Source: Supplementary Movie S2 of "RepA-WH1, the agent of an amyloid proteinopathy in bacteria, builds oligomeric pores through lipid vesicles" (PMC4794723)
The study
The authors work with RepA-WH1, an engineered bacterial protein domain that can form amyloid, and test in a cell-free system how it interacts with artificial lipid vesicles. RepA-WH1(A31V) is a highly amyloid-prone mutant, here fused to the red fluorescent protein mCherry.

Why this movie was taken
It belongs to the single-vesicle assays. No cells are filmed. Giant unilamellar vesicles (GUVs; POPC:POPG 1:1 according to the related figure) were filled with calcein, a green fluorescent tracer. Untagged (His6 removed) RepA-WH1(A31V)-mCherry (red; 0.4 µM according to the related figure) was added outside. Companion movies use the His6-tagged protein and H6-mCherry alone. Green reports calcein; red reports the protein. Single-panel confocal time-lapse, both channels merged, one frame every 10 s; the file has 90 frames (about 15 min if each is one acquisition). No clock is printed, and the delay between protein addition and the first frame is not stated. Scale bar 50 µm.

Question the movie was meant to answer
What happens over time, if anything, to the green and red signals and to the vesicles themselves in the presence of the untagged protein?

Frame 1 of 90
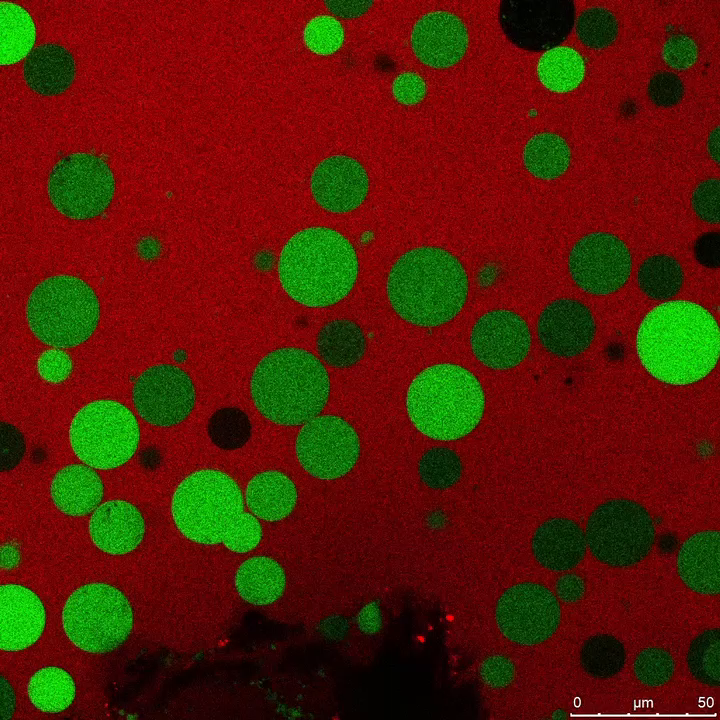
The system is a stripped-down membrane model: giant vesicles, each a single closed compartment bounded by a POPC:POPG bilayer, with calcein inside and RepA-WH1(A31V)-mCherry outside. An intact bilayer blocks both solutes. POPG also makes the surface negatively charged, which could attract basic patches on the protein, and the experiment asks whether the amyloid-prone domain can then breach the barrier. Calcein (about 0.6 kDa) is far smaller than the fusion protein (roughly 40 kDa), so small pores would release calcein while still excluding protein, whereas large defects or rupture would let both cross.

At this first time point the vesicles are round and sharply bounded, and their membranes exclude the protein, since mCherry fills the surrounding solution but not the lumens. No mCherry rim stands out on the bilayers, so any bound layer is too sparse to detect here. Bright protein clusters appear only on an irregular mass, probably aggregated lipid, that otherwise excludes the protein.

Calcein content already varies widely, and a few vesicles are nearly empty yet still exclude mCherry. Uneven loading could explain this, but so could leakage through small pores before filming began. Only change within individual vesicles can separate the two.

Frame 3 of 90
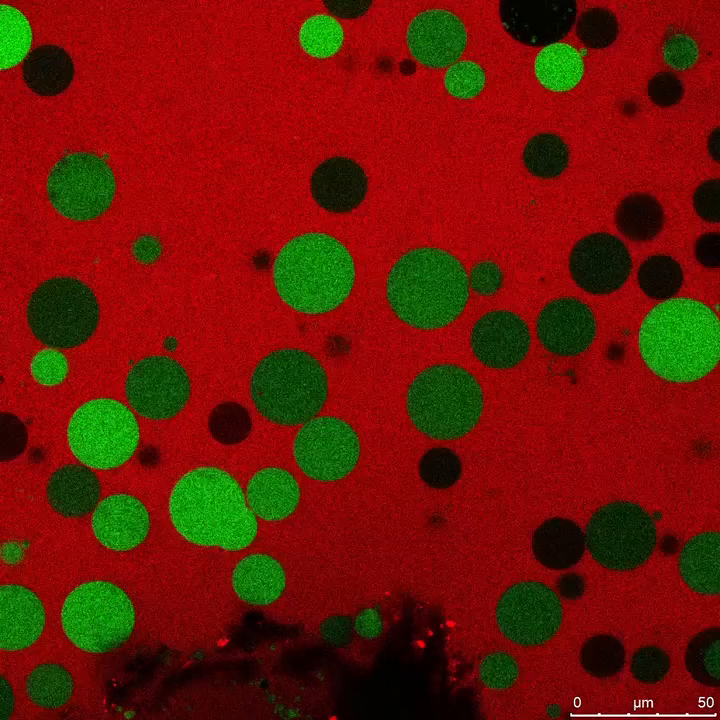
Calcein is now escaping from individual vesicles whose membranes still keep most of the protein out, which points to small pores rather than rupture. Over about 20 s, several vesicles fade continuously to a quarter or less of their starting level while staying round and nearly the same size, and mCherry stays low even in the emptied ones, apart from a faint rise in one or two small vesicles that were already empty. Photobleaching is an unlikely main cause, because some vesicles stay bright beside fading neighbours.

RepA-WH1 probably binds the anionic bilayer and assembles into oligomeric pores that pass calcein much more readily than the fusion protein. Vesicles over 25 µm wide lose about half their calcein in this time; doing so through nanometre-sized pores would take many of them, by my rough estimate hundreds or more. Differences in when enough pores form could explain the unequal loss, and the brightening mCherry outside suggests protein is still spreading into the field. Prior leakage now seems the likelier explanation for many of the dim vesicles seen at the start.

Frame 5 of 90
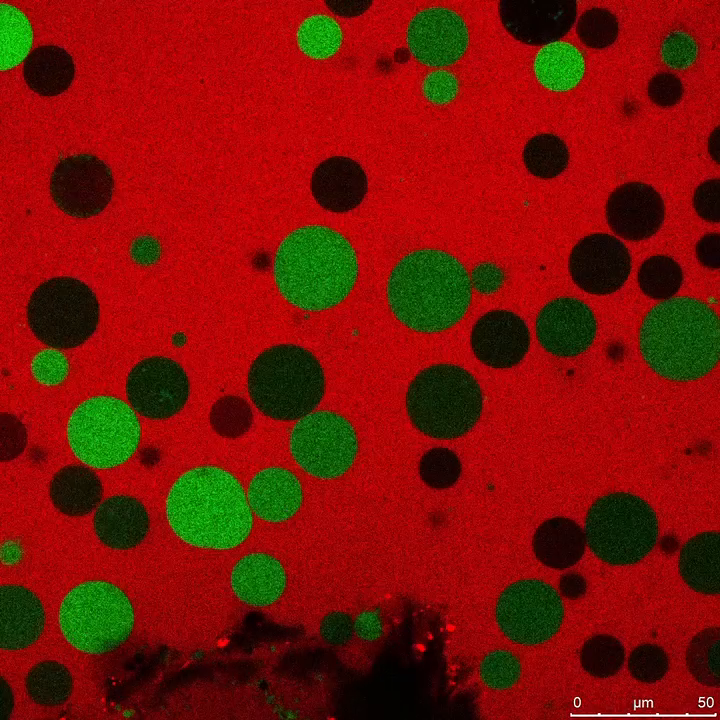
Leakage continues vesicle by vesicle, mostly gradually but once abruptly, and in a few vesicles the barrier is failing for the protein too. A vesicle nearly 30 µm wide that was among the brightest loses about half its calcein over 20 s without changing size, as expected for flow through persistent pores. A speckled vesicle about 23 µm wide instead loses most of its calcein between two images 10 s apart, narrows by roughly 6%, and at once begins to admit mCherry. That suggests a much larger opening, perhaps a brief tear in a tense membrane, yet it survives as a round vesicle.

mCherry also rises inside one small, already empty vesicle and in the space around a calcein-filled vesicle that appears nested within a larger one. The nested vesicle kept its calcein while its enclosing vesicle emptied, and loses more than half of it only now that protein reaches it, so contact with protein probably triggers each bilayer's failure. Most other empty vesicles remain much darker to mCherry, so the openings differ between membranes.

A two-lobed vesicle rounds up and remains bright. Its fluid bilayer is relaxing, possibly by widening of a neck between connected lobes, without gross spilling of its contents.

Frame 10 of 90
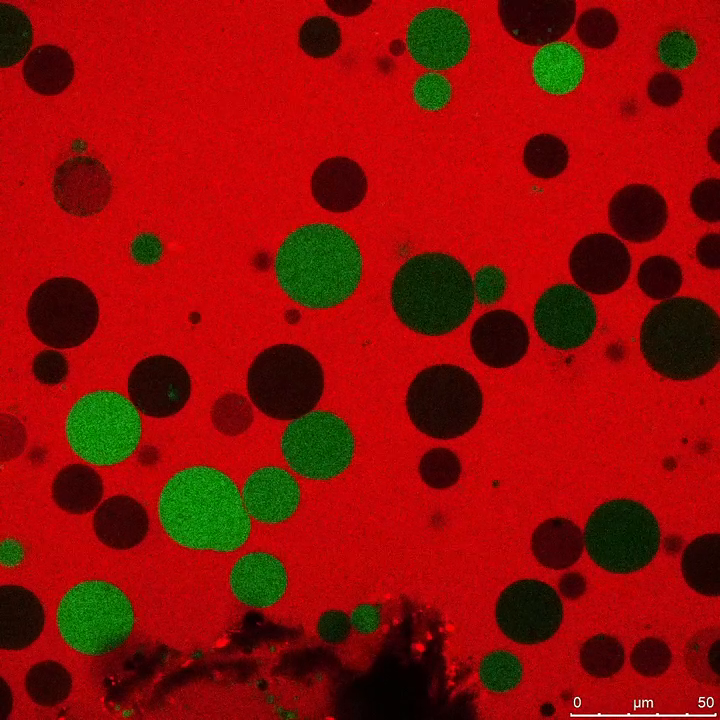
Leakage now spreads to vesicles that had held their calcein, and smaller ones empty faster. Two bright vesicles about 13–15 µm wide lose most of their calcein within 20–30 s, while one nearly 30 µm wide holds at first and then loses just over half in about 30 s, and its similar-sized neighbour is only starting. At equal pore density, smaller vesicles should empty faster because they have more membrane per unit volume. Size does not set the start, though, since some small vesicles stay filled.

The vesicles that still hold calcein are swelling: most are now about 10% wider than at the start, whereas early leakers are no wider. Their calcein dims roughly as much as this dilution predicts, so water is probably entering sealed vesicles as the added protein solution mixes in. In hypotonic media such swelling tenses bilayers and can itself open transient pores (PMC4197780), so tension may help the protein breach them, although brief tears that reseal would not empty a vesicle this completely.

Protein entry follows as a slower second stage, furthest advanced in the speckled vesicle and in the space around the nested one. The nested vesicle empties within this interval, then begins to admit mCherry.

The two-lobed vesicle has not stayed round, as I suggested: its lobe is visible again, so its membrane is probably slack.

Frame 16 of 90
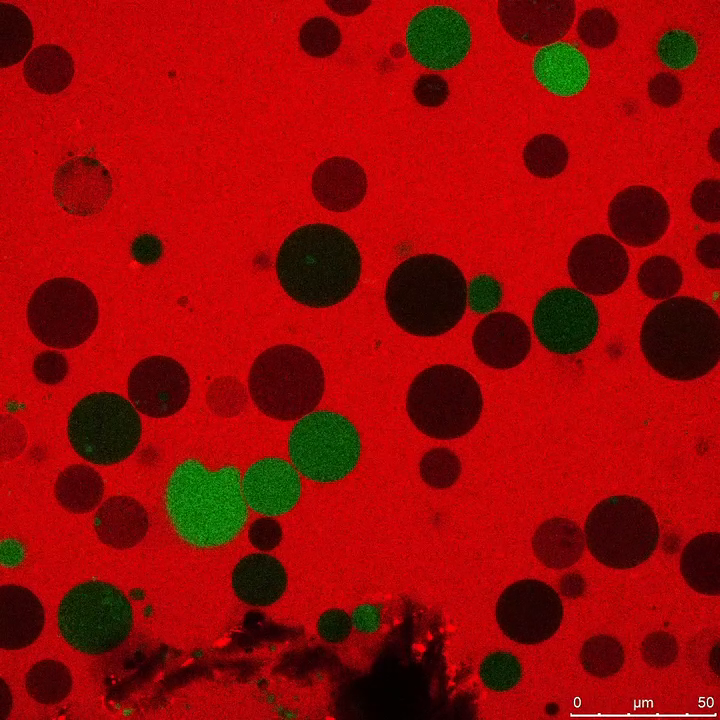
Leakage now reaches several of the large vesicles that had held their calcein longest, while the protein is slowly entering many that emptied earlier. Three vesicles 25–30 µm wide lose most of their calcein over roughly 30–40 s yet stay round and keep their size, so their membranes are perforated, not burst. mCherry rises gradually in many long-empty lumens, while similarly large but recently emptied ones remain darker. That contrast makes stray light, which I had allowed for, a weaker explanation, and it fits pores that pass calcein quickly and protein slowly, or that widen with time.

The two-lobed vesicle rounds up, then a calcein-filled vesicle about 12 µm wide appears beside it, probably a pinched-off lobe, though drift into focus is possible. The small vesicle empties within about 10 s while its large neighbour stays bright, so their lumens are separate. The larger one then deforms and indents, consistent with excess, flexible membrane, and still retains calcein.

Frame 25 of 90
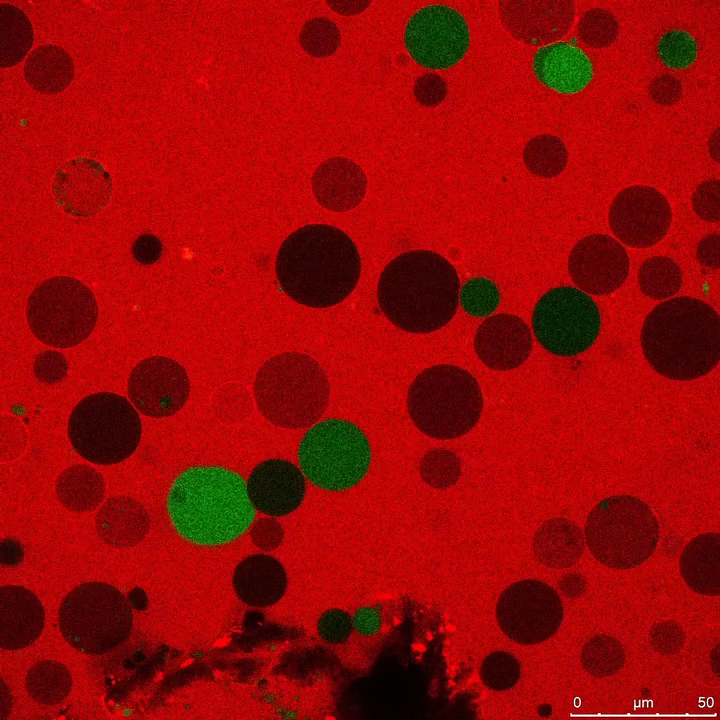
Leakage keeps recruiting vesicles one at a time, and protein entry now runs almost to completion in a few. A calcein-filled vesicle about 20 µm wide holds steady at first, then empties over roughly 40 s, while a larger vesicle close beside it stays filled; local protein supply therefore cannot alone set the onset. A chance event, such as nucleation of a pore-forming assembly on each membrane, could explain this.

A slower kind of leak also appears. A filled vesicle pressed against a large emptied one now shows two compartments, a bright core and a dimmer crescent; the crescent keeps fading while still excluding mCherry and the core stays bright. A few small pores in one of two nested or overlapping bilayers would fit.

In the most permeable vesicles, lumenal mCherry nearly matches the surroundings, yet a faint mCherry rim still marks a round membrane. The bilayer thus survives, probably carrying bound protein, a rim I could not detect at the start. The delay before protein entry also varies: one recently emptied vesicle already outpaces larger ones emptied earlier, so pore size or number probably differs between membranes.

The deformed vesicle rounds up, still filled, as a dim internal compartment appears. Its excess membrane may have budded inward, although an overlapping vesicle is possible.

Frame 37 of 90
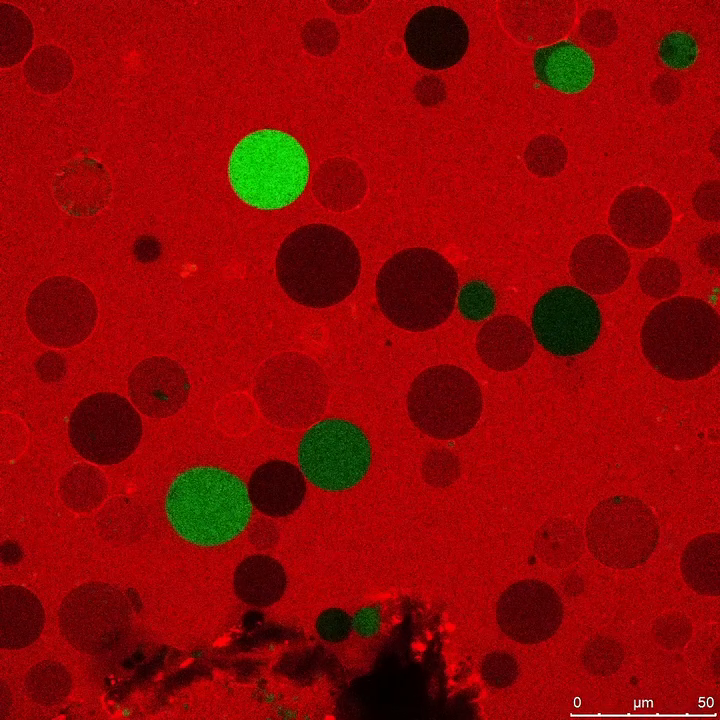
The membranes are still breached one at a time, and more of them now visibly carry protein. A steadily filled vesicle about 22 µm wide loses most of its calcein within roughly 60 s, staying round and still excluding mCherry. Lumenal mCherry meanwhile moves closer to the outside level in many older leakers. Rims grow clearer on several, including one whose lumen already matches its surroundings, so bound protein probably persists or accumulates on membranes after they are breached.

A strongly calcein-filled vesicle about 28 µm wide enters the plane partway through, its cross-section widening within 20 s. It probably drifted or sank in, and it shows that some vesicles remain sealed even now, although its earlier protein exposure is unknown.

The once-deformed vesicle becomes rounder and dims only slowly. Because other filled vesicles and the external mCherry also fade gently, photobleaching may contribute to this slow decline, though not to the abrupt emptying; protein binding could also deplete the external pool.

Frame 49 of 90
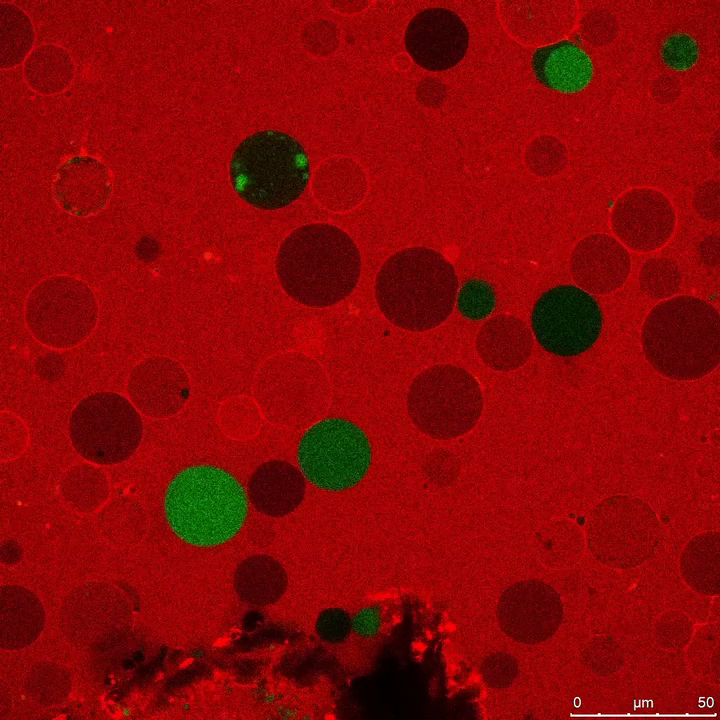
The latest membrane to fail belongs to the bright, roughly 28 µm vesicle that entered the plane earlier. It holds its calcein for the first minute or so, then empties over about 40–60 s, staying round and still excluding most of the mCherry. Its late failure again fits a variable wait before pores form, followed by fast escape.

As its lumen clears, small calcein-filled compartments appear near the inner face of its membrane, previously hidden by equally bright contents. They are probably vesicles enclosed within it or buds from its wall, and they change position or cluster as it empties. Calcein persisting beside an emptied lumen argues strongly against photobleaching. Protein has barely reached these inner membranes, which could explain why they stay sealed, so pores must form on each exposed bilayer.

Elsewhere, protein rims sharpen on several leaky vesicles whose lumens approach the outside level. A few filled vesicles still hold calcein.

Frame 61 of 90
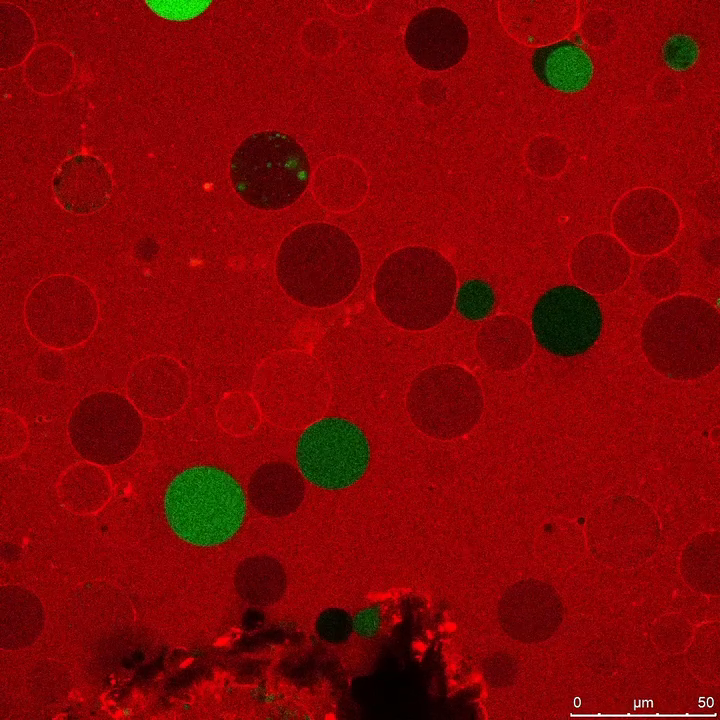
Rapid perforation is now confined to membranes already breached: I see no other well-filled vesicle empty during these two minutes, so the survivors are a resistant minority. Thicker, multilamellar walls or a shrinking pool of active protein could explain this, but neither is tested here. Slow leakage continues, however: the crescent compartment beside its bright core has dropped to a fraction of its earlier calcein and still excludes mCherry, so some bilayers probably carry only a few small pores. A strongly filled vesicle, seen only in part, enters the plane midway and stays bright, so high calcein retention is still possible this late.

The latest vesicle to leak finishes clearing within about 20 s, then its lumen slowly gains mCherry while it stays round. This repeats the order of calcein out first, protein in later. Its enclosed compartments shift and regroup, so they are probably small, mobile vesicles rather than fixed buds. The brightest fades over the last 20–40 s; it may have left focus or begun leaking as protein reached it, and this view cannot decide.

Elsewhere, mCherry rims become more distinct on several round, leaky vesicles, suggesting that protein stays bound, and perhaps accumulates, on surviving bilayers.

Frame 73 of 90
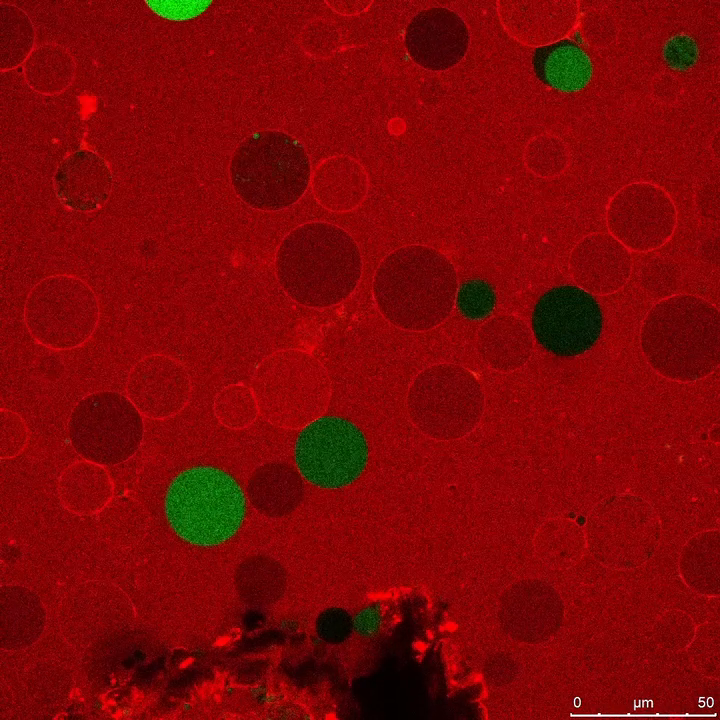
Rapid perforation has largely run its course here. No well-filled vesicle empties over these two minutes, which strengthens the idea of a resistant minority, while protein keeps equilibrating slowly across membranes already breached. The latest vesicle to leak gains mCherry gradually and now approaches the level in similarly large, older leakers, yet stays round and the same size. Its membrane therefore still behaves as a restrictive, porous wall. Permeability also remains uneven: a calcein-poor vesicle about 12 µm wide beside the aggregated mass has lost most of its modest starting calcein over the past several minutes, far more than its filled neighbour, yet stays almost free of protein. Slow leakage through a few small pores explains this better than poor loading alone.

The enclosed compartments keep moving, and only a few small ones remain in view. The brightest dims, brightens again and then disappears, which suits movement through focus better than steady leakage, though some may also have leaked.

mCherry rims persist on emptied vesicles, and a protein-rich clump appears beside the speckled-rimmed vesicle. It may be a protein–lipid aggregate, but drift into view cannot be separated from local assembly.

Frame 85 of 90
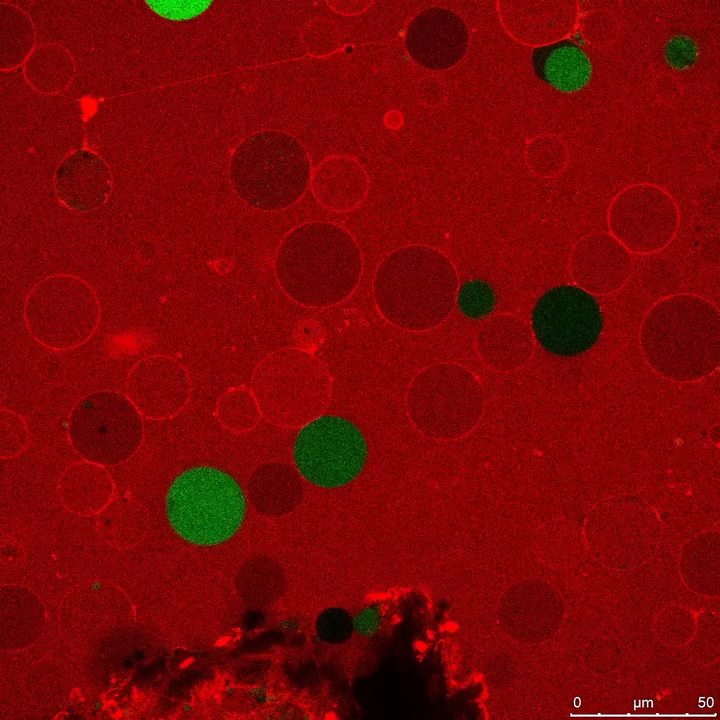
The system is close to a steady state on this timescale: I see no filled vesicle empty in these two minutes, and the calcein-poor vesicle beside the aggregated mass still excludes protein. Resistance therefore lasts, while membranes breached long ago stay round and keep distinct mCherry rims. Several large leakers still hold less mCherry than the outside, so protein is crossing their pores very slowly, if equilibration has not stalled.

In the latest vesicle to leak, the enclosed calcein-bearing compartments keep rearranging and then almost disappear in the last 20–40 s. Leakage as protein reaches them is possible, but so is movement out of focus. In an older leaker, a small dark compartment comes into view, probably an inner vesicle that still excludes protein.

A thin mCherry-positive strand over 100 µm long becomes clear, running from the protein-rich clump toward a distant vesicle. It is probably a protein-coated lipid tether, though a protein fibre is possible; it was faintly visible earlier, so it need not have just formed.

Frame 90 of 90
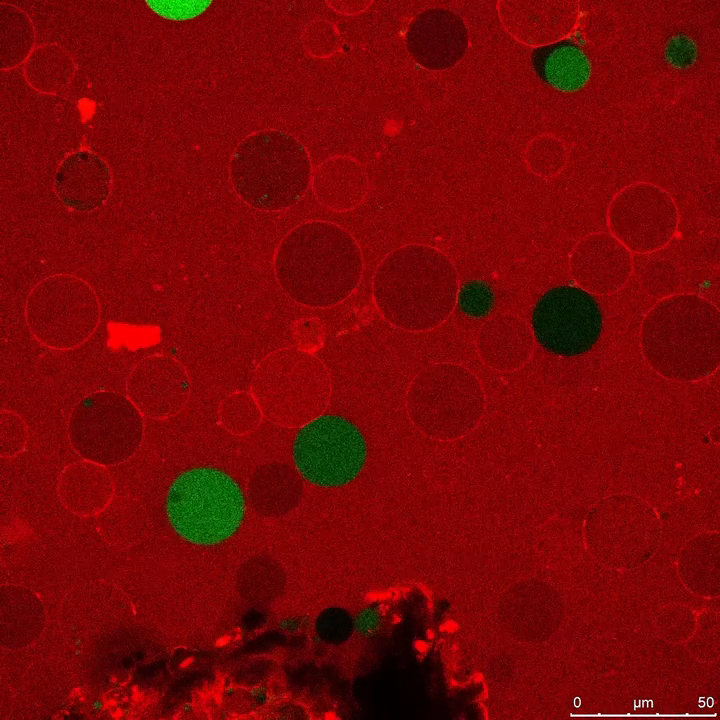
The system ends in a split, nearly steady state: the remaining calcein-filled vesicles keep their contents over these 50 s, while the breached ones stay round, rimmed with mCherry and unevenly filled with protein. Overall, the untagged protein appears to perforate bilayers one at a time, releasing calcein quickly and admitting protein slowly without bursting them. This movie alone has no protein-free comparison.

In the latest vesicle to leak, small calcein-bearing compartments reappear and gather mostly along the inner face of its membrane. Their near-disappearance, which I had allowed might be leakage, is thus better explained by movement out of focus, with at least some inner membranes still sealed.

A blurred protein-rich body sharpens into a blocky mass about 18 µm long, so a preformed aggregate probably settled into focus rather than growing there. The long strand fades from view, and detachment cannot be separated from leaving focus.

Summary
Each vesicle is a closed POPC:POPG compartment, and its bilayer sets whether calcein leaves and RepA-WH1(A31V)-mCherry enters. At 0 s most vesicles hold some calcein and all exclude most of the protein. Of 49 calcein-containing vesicles I could follow, 18 have lost over half by 20 s (frame 3), 32 by 90 s (frame 10) and 42 by 4 min (frame 25). The rest fail one at a time until about 8 min; calcein falls with time constants of roughly 6–30 s, faster in smaller vesicles. Vesicles still filled meanwhile swell, mostly by about 10% in width by 90 s, as the protein solution mixes in. Protein enters about twenty times more slowly than calcein leaves: emptied lumens reach a median of about 0.2 of the outside level at 90 s, 0.65 by 6 min (frame 37) and 0.85 by 10 min (frame 61). External mCherry rises until about 100 s, plateaus, then declines after about 3 min, which also narrows the difference. Rims become clear on many leaky membranes. From 10 min to the end (14 min 50 s), no well-filled vesicle empties, but a few compartments leak calcein over minutes without admitting protein. The protein probably forms pores that pass calcein readily and protein slowly; vesicles that lose calcein faster also tend to gain protein faster, as if the same pores passed both. Pores themselves are not resolved.

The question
In the presence of untagged protein, calcein leaves most vesicles asynchronously, mCherry then enters more slowly and unevenly, and vesicles generally persist as round, often rimmed membranes rather than bursting. Frames 1 and 10 show calcein loss with protein still mostly excluded; frames 37, 61 and 90 show protein entry and strengthening rims. A few vesicles retain calcein and exclude protein at frame 90. In the companion H6-mCherry movie, vesicles that stay in view keep their calcein for over 13 min with only mild fading, so imaging and mCherry alone are unlikely causes, although its external mCherry signal is much dimmer. This movie itself has no protein-free control, leakage may have begun before filming, and osmotic tension may contribute early. Merged channels, photobleaching and focal drift limit exact amounts. It also cannot by itself show the effect of removing the His6 tag.

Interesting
1. Distinct mCherry rims mark many leaky vesicles, often 15–25% above the surroundings by the end, but none is evident on the filled survivors (frame 90). Survivors may bind less protein, or rims may need access to the inner leaflet. In the companion His6-tagged movie, filled vesicles do carry rims, so binding can precede leakage there. I am fairly sure of the pattern. Separate-channel rim measurements before and after leakage, with labelled lipid to score lamellarity, would test this.

2. Filled vesicles swell while early leakers do not (frames 1 and 10). In several, calcein dims in proportion to the volume gained, which favours water entry over settling through focus, and vesicles in the H6-mCherry movie widen by only a few per cent. I am fairly confident of swelling, less so of its role in leakage. Matched osmolarities, and the same dilution without protein, would separate tension from pore formation by the protein.

3. Each bilayer seems to be breached separately. A nested vesicle kept its calcein while the enclosing one emptied, then leaked once protein filled the space around it (frames 1–10), and small compartments outlasted the calcein of a late leaker (frame 61). I am fairly sure of the sequence in the nested vesicle, but it is a single case at the field edge. Three-dimensional tracking with a second lumenal dye would test whether inner vesicles always wait for protein.

